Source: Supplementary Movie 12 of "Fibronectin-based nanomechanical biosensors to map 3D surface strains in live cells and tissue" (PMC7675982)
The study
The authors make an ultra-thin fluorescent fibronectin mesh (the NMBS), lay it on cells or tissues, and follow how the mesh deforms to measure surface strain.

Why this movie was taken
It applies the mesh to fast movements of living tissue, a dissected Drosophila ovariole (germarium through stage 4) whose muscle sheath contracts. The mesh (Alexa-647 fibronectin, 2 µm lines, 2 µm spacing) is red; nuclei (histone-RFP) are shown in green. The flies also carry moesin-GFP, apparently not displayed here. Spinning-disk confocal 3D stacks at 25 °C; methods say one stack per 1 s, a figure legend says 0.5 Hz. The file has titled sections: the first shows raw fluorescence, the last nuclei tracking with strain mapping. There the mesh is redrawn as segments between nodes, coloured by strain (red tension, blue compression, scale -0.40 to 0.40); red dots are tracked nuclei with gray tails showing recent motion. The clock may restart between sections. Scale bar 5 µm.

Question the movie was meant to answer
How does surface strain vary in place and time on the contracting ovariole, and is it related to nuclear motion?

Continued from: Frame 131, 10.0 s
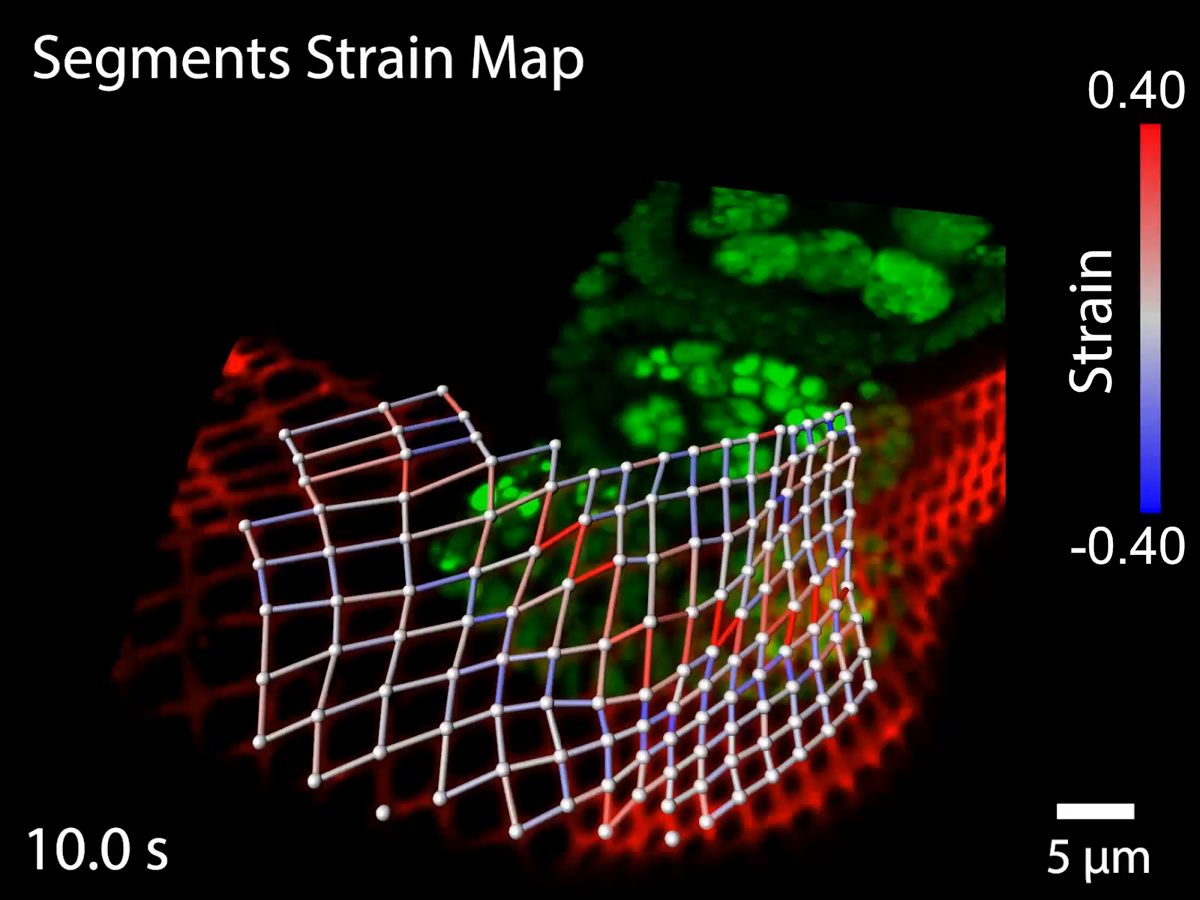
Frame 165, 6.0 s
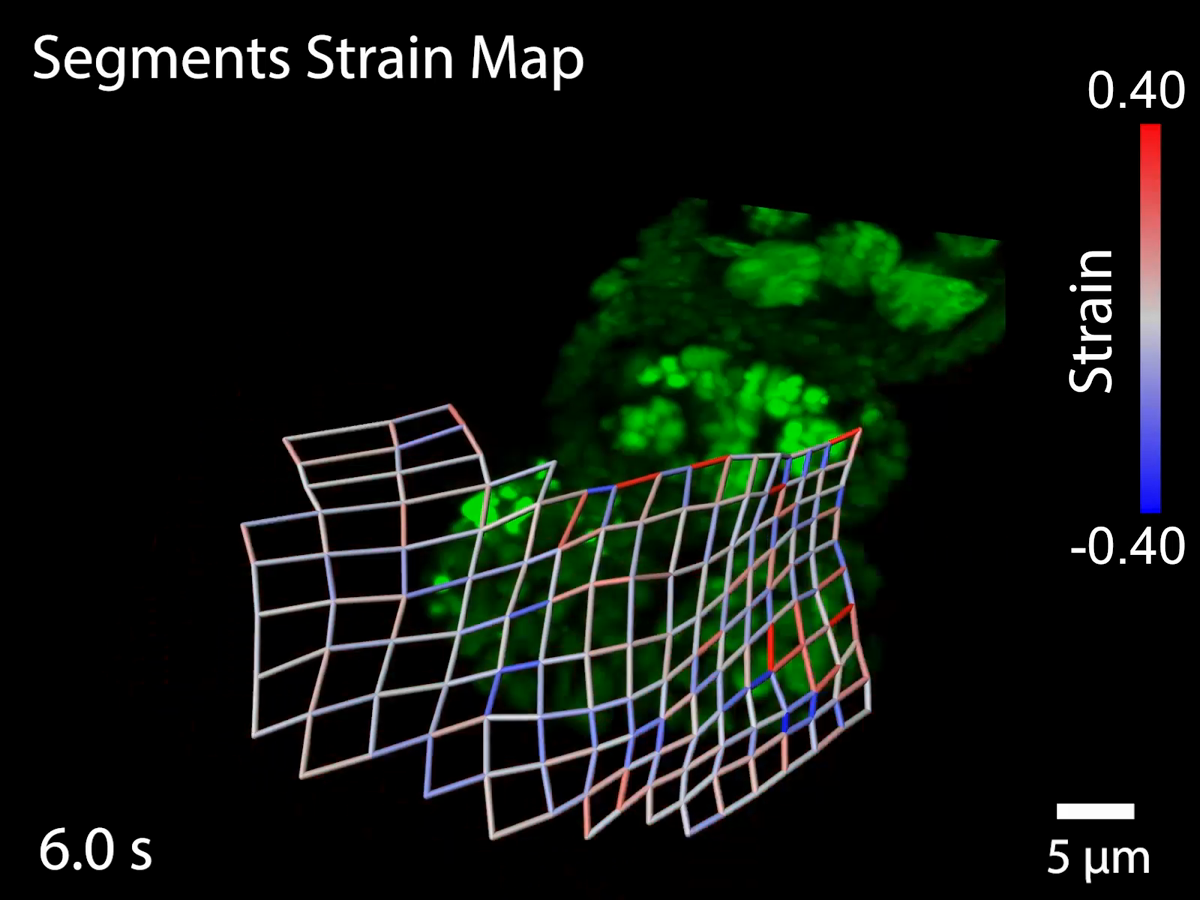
The ovariole surface changes from stretched to shortened by 12.0 s. The tension band across both small-nuclei domes largely fades, while compression just below it strengthens into a nearly continuous band. The deep tissue ends this step almost where it began: the younger cyst and the nurse-cell nuclei lie within about 0.3 µm of their 10.0 s positions across the field. The mesh instead closes in from both sides. Its outer margin comes about 1.3 µm toward the older chamber, and the edge beside the younger cyst slips roughly 0.5 µm the other way, so the surface between them is crowded. The cyst's chromatin lobes are drawn out at 12.0 s, so the tissue was probably moving during this stack. A squeeze by the sheath or recoil of the stretched mesh could both bring the margin in; nothing here separates them.

The clock then runs backward from 12.0 to 6.0 s, and the tension band and edge links reappear as before. This is replay, not relaxation or a second contraction, so it adds no evidence for rhythm. With raw fibronectin hidden, crowded small nuclei show beneath the most strained segments, fitting an epithelial surface moved by the sheath.

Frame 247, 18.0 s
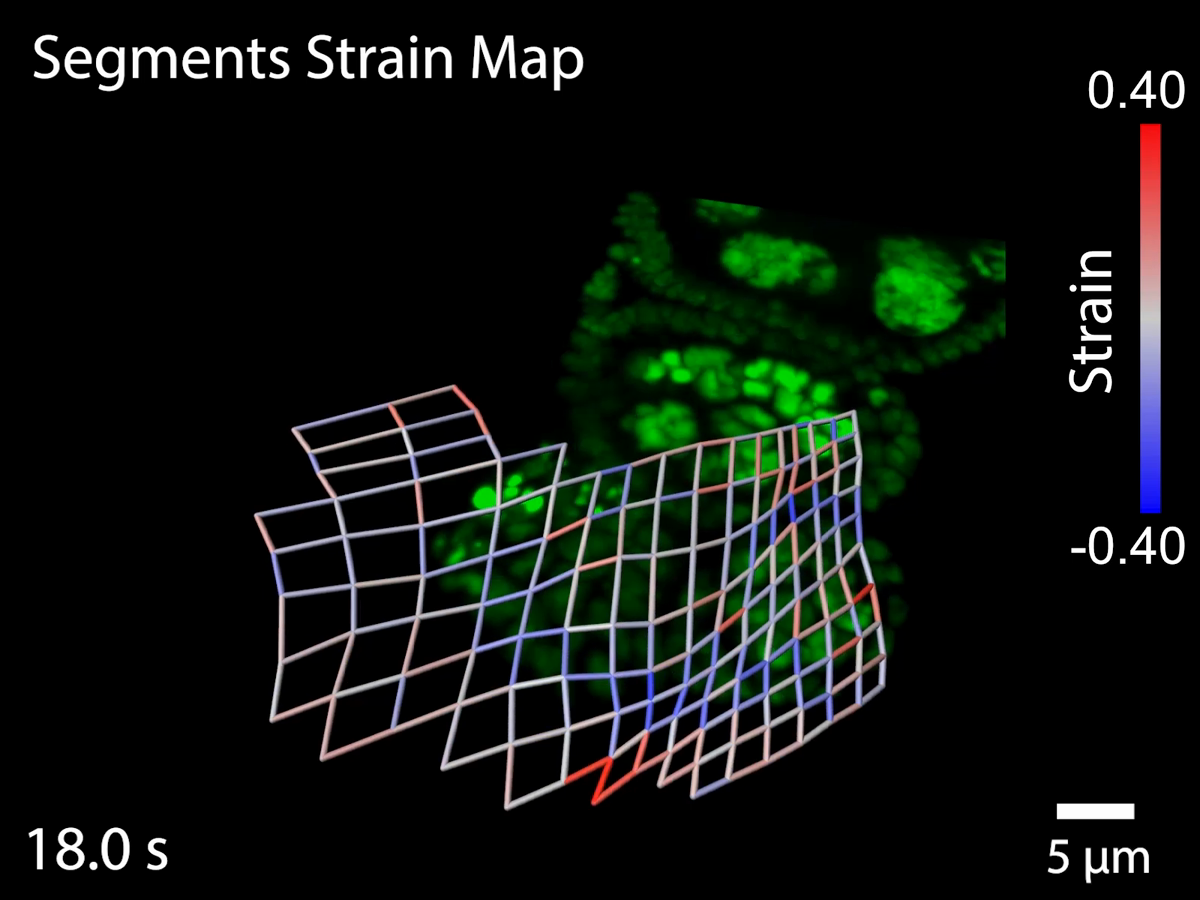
The ovariole surface swings from shortening back to stretch and then quiets. After the clock replays to 12.0 s, the compression band below the small-nuclei domes has flipped by 14.0 s to tension along the mesh's outer margin. By 16.0 s most segments are near neutral, and at 18.0 s only mild compression remains there. A reversal within 2 s suits pulling and release by the striated sheath, but this sampling cannot establish a rhythm. Two margin segments stay tense at most times, so they may reflect tracking or a local fold.

The nurse-cell nuclei shift back and forth: three show at 10.0 s, two at 14.0 s, three at 16.0 s and two at 18.0 s, probably because the chamber rolls or moves in depth. Their arrangement at 10.0 and 16.0 s is similar, yet surface strain was strong then and weak now, so deep position alone does not set it. At 18.0 s two facing follicle-cell rows separate the chambers, strengthening the reading of distinct cysts. The mesh's far end has also shifted by roughly 1–2 µm, possibly through drift, so it is not a fixed anchor as I implied.

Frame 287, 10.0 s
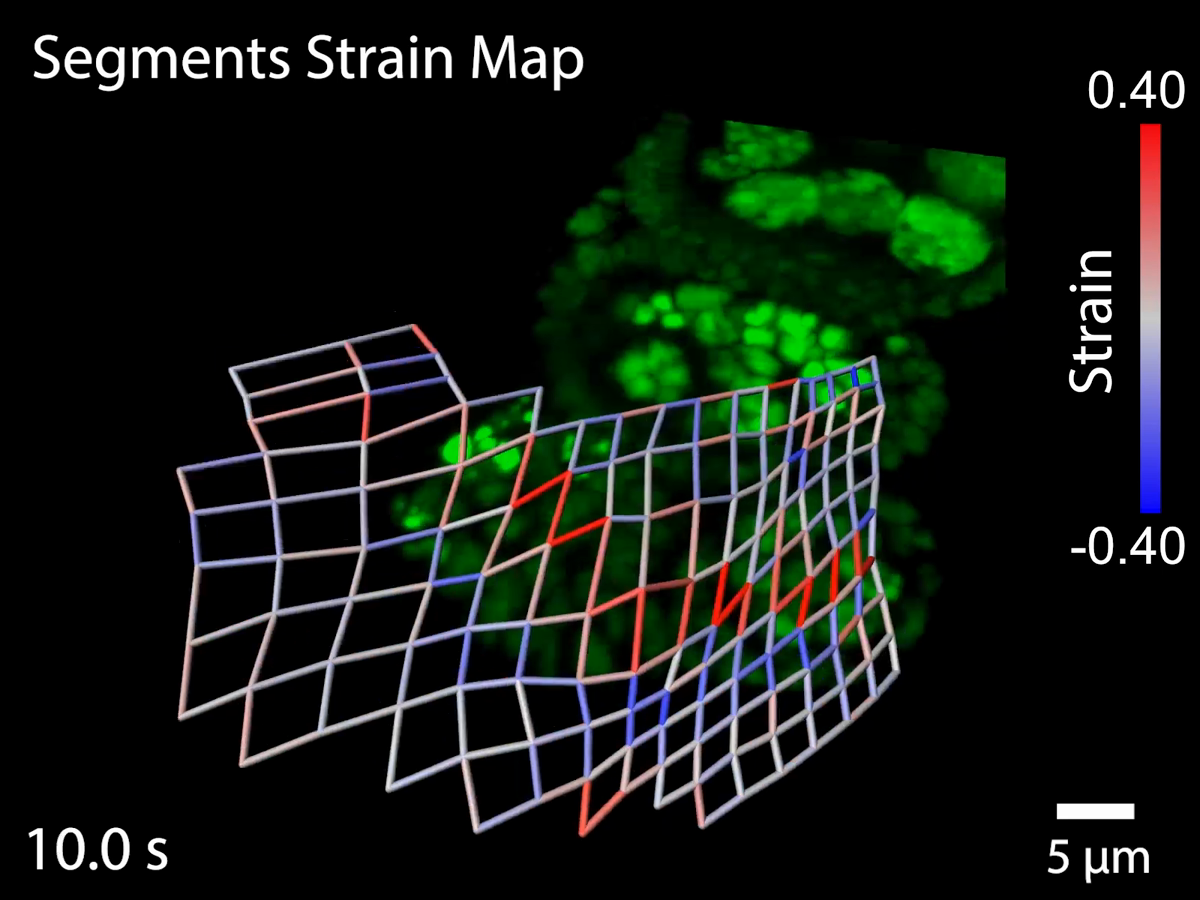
The ovariole does nothing new here: it is held at 18.0 s, then the clock runs back through 16.0 to 10.0 s while the view turns and comes closer. The returning tension band is therefore replay, not a second contraction. Segment strains stay the same while the view turns at 18.0 s, so the mild compression left there is not a viewing artefact.

Setting the two states side by side does clarify the motion. The tissue looks displaced between them, but most of that is the changing view: compared from one angle, the younger cyst and the mesh edge beside it differ by less than 1 µm between 10.0 and 18.0 s. The mesh's outer margin differs more, lying roughly 2 µm farther from the older chamber at 10.0 s. With similar chamber positions, the strong stretch at 10.0 s, across the small-nuclei domes between that edge and the margin, therefore goes with a surface extended toward the margin. The mesh beyond the nuclei also looks broader at 10.0 s yet stays mostly weakly strained, as expected if it is only seen from closer.

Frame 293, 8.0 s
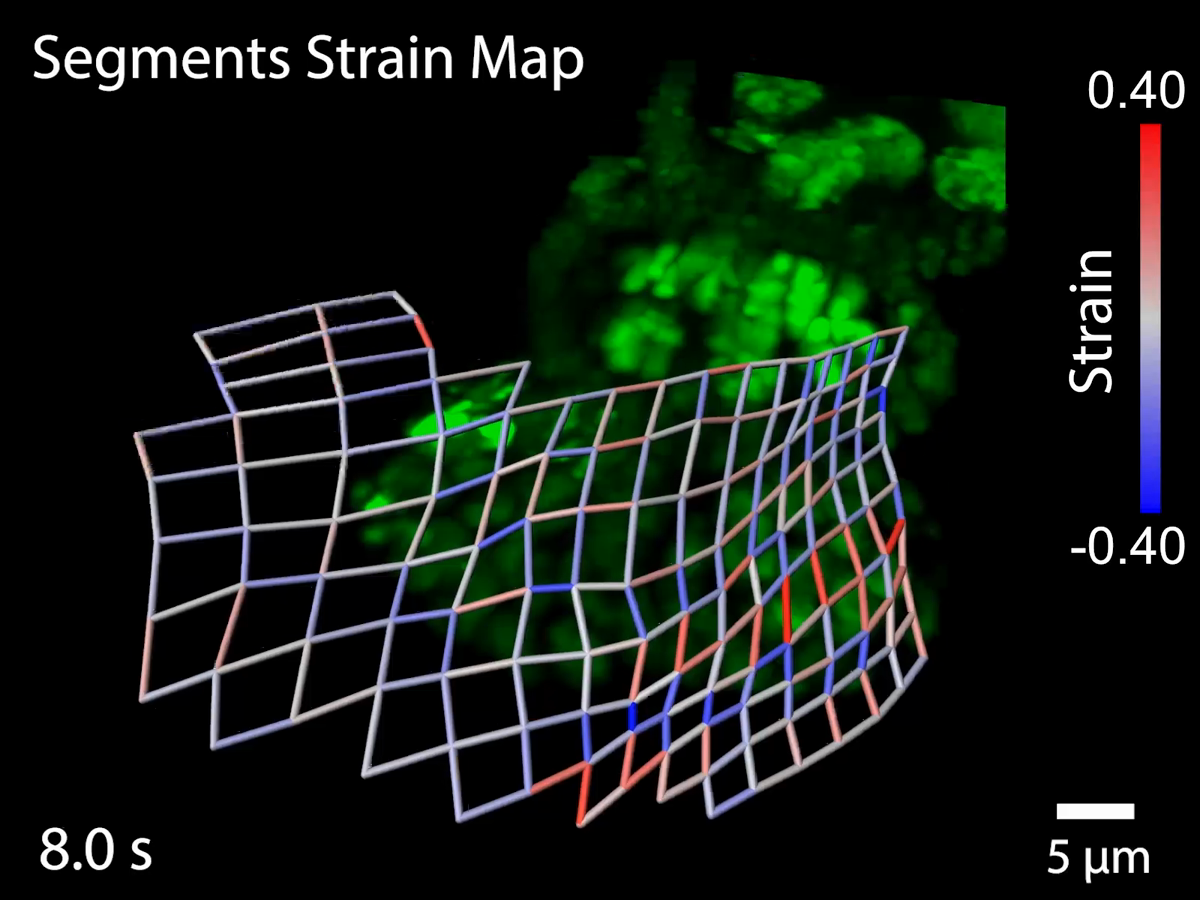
The ovariole is not relaxing here: the clock runs back from 10.0 to 8.0 s, so the tension band's disappearance is replay. In true time order, 8.0 s is a build-up. Several segments over the small-nuclei dome nearer the mesh's curved side are already tense, and by 10.0 s tension is stronger and reaches across both domes.

The nuclei hint at when the tissue moved fastest. At 8.0 s the younger cyst's chromatin lobes are drawn out and the nurse-cell nuclei have ragged edges, whereas both are compact at 10.0 s. Histone sits in chromatin, which would not stretch and recover this way, so the tissue probably moved during the 8.0 s stack. Surface tension is nonetheless greater at 10.0 s, so speed alone does not set it. Motion during the stack could also distort the measured 8.0 s strain.

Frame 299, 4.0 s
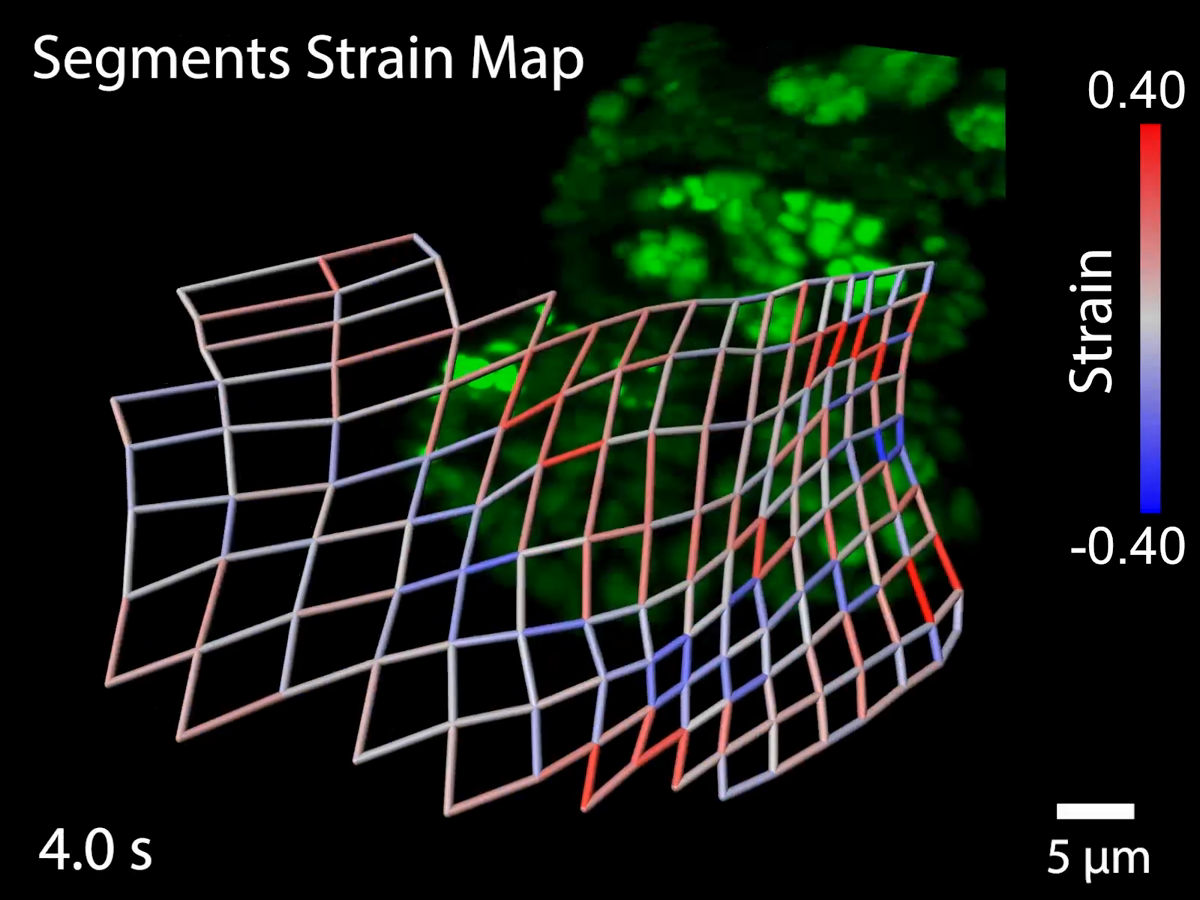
The ovariole is shown in reverse: the clock runs from 8.0 s back through 6.0 to 4.0 s, so the returning stretch is replay, not a new contraction. In true order tension eases. At 4.0 s many segments running toward the older chamber are tense, and mild tension reaches into the mesh beyond the nuclei. By 6.0 s most of it has faded, leaving short tensile links along the edge beside the younger cyst and a tense patch over the dome nearer the mesh's curved side; by 8.0 s tension persists mainly over that dome. The same edge meanwhile retreats from the older chamber by roughly 1.5 µm, together with the younger cyst, while the outer margin stays nearly still; the larger shift seen on screen is mostly the view moving closer.

With the band at 10.0 s, the surface was therefore stretched twice, about 6 s apart. Two sheath contractions would fit, but two events do not establish a rhythm. The younger cyst's chromatin lobes are separate at both 4.0 and 6.0 s despite different strain, so blur within a stack and surface strain do not simply go together.

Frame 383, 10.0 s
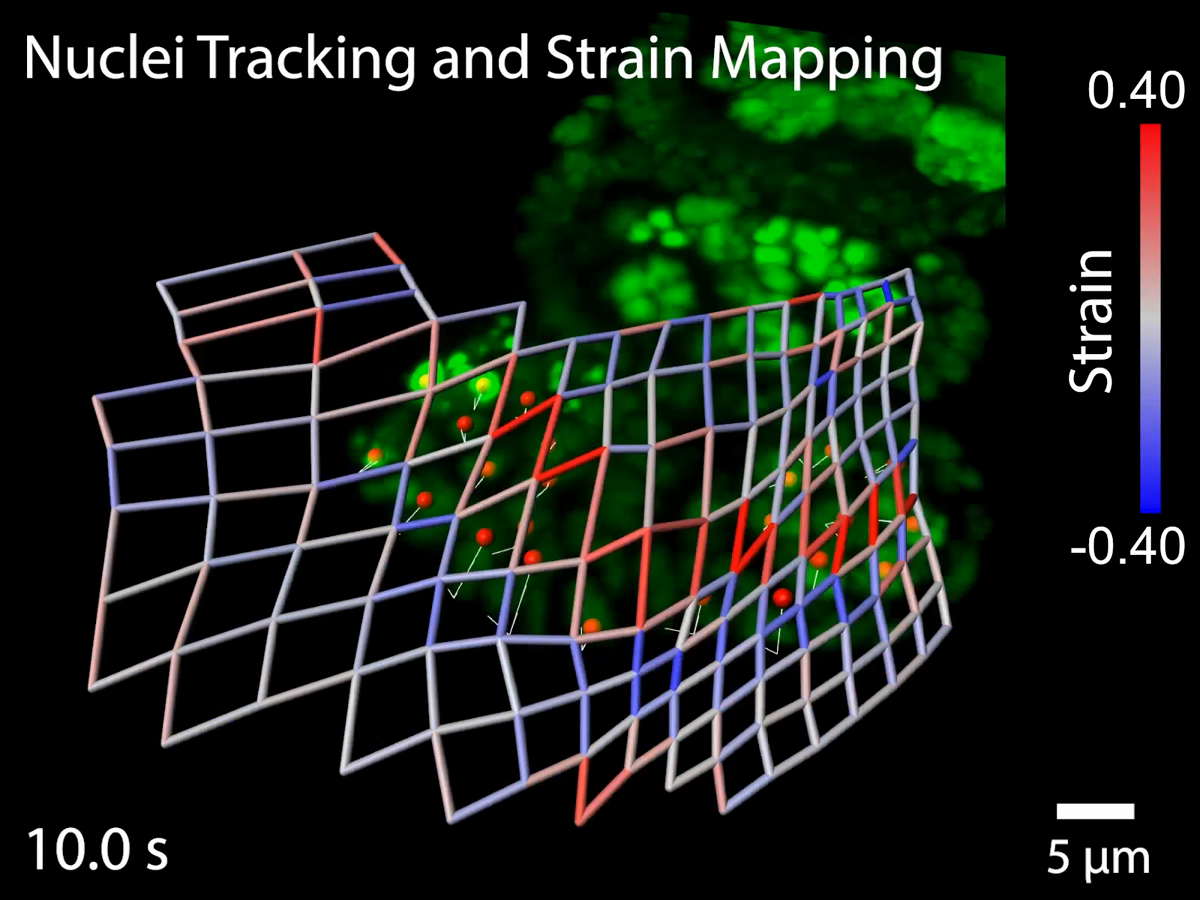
The ovariole's small nuclei move out and partly back beneath the mesh, as a sheath contraction and its release could make them. This is the same 4.0–10.0 s interval, now with nuclear tracks. From 4.0 to 6.0 s most tracked nuclei move roughly 2–2.5 µm away from the older chamber, allowing for a closer view than the scale bar assumes, as stretch near the mesh edge fades. By 8.0 s they shift less, mostly under about 2 µm, and turn. By 10.0 s they head back, by about 1 µm near the mesh edge but up to 3–4 µm farther under the domes, as tension crosses the domes. The mesh's outer margin stays nearly still, so this is not a turned view.

The return is also incomplete: several nuclei that can be followed near the mesh edge still lie 1–2 µm short of their 4.0 s positions. Such uneven motion, with probable slip or rolling beneath the mesh, could set tension beside compression. From other work the sheath's fibres run around the ovariole, not along it (PMC1526757), so they would shift nuclei lengthwise by squeezing or rolling the chambers, not by pulling directly. Nuclear motion and strain change together, but the direction of motion alone does not predict local strain.

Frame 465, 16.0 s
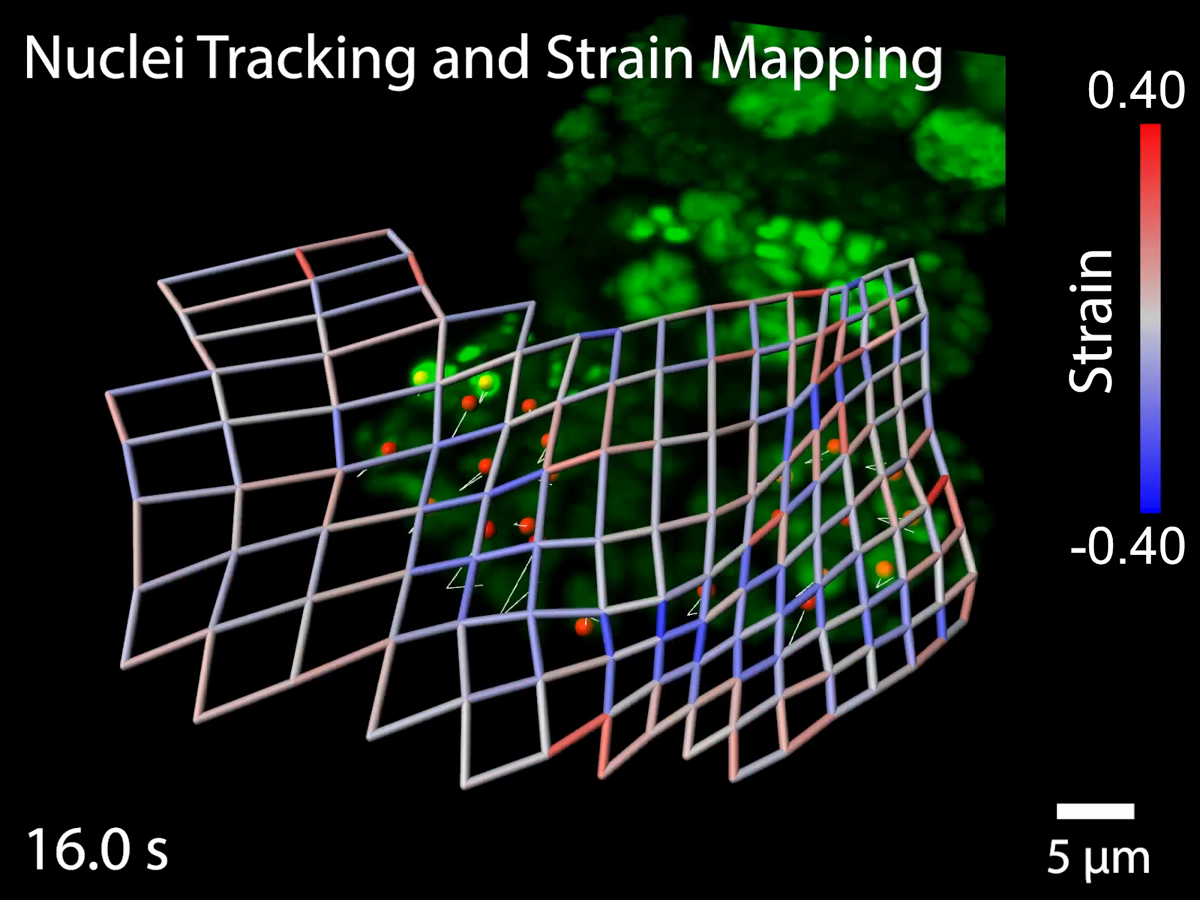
The ovariole's small nuclei complete another swing out and back, but it starts unevenly. By 12.0 s most tracked nuclei have moved less than about 0.7 µm; only some nearest the outer side have moved up to roughly 2 µm away from the older chamber. The mesh's outer margin meanwhile comes in by more than 1 µm, and the surface between is crowded into compression below the domes. By 14.0 s those outer nuclei have gone roughly 2–2.5 µm farther and sideways, toward the mesh's far end, and the margin moves back out as stretch passes to it. By 16.0 s the nuclei return by about 1–4 µm, most on the outer side. The margin comes in again, and strain is mild with some compression left below the domes.

Nuclei lie near the older chamber at about 4, 10 and 16 s, hinting at a 6 s rhythm, though 2 s sampling leaves this tentative. Their positions at 10.0 and 16.0 s are similar, yet only 10.0 s shows strong tension. At 16.0 s the outer margin lies roughly 2 µm farther in. Strain therefore probably follows how far tissue moves relative to the neighbouring mesh, whose margin moves to its own timing.

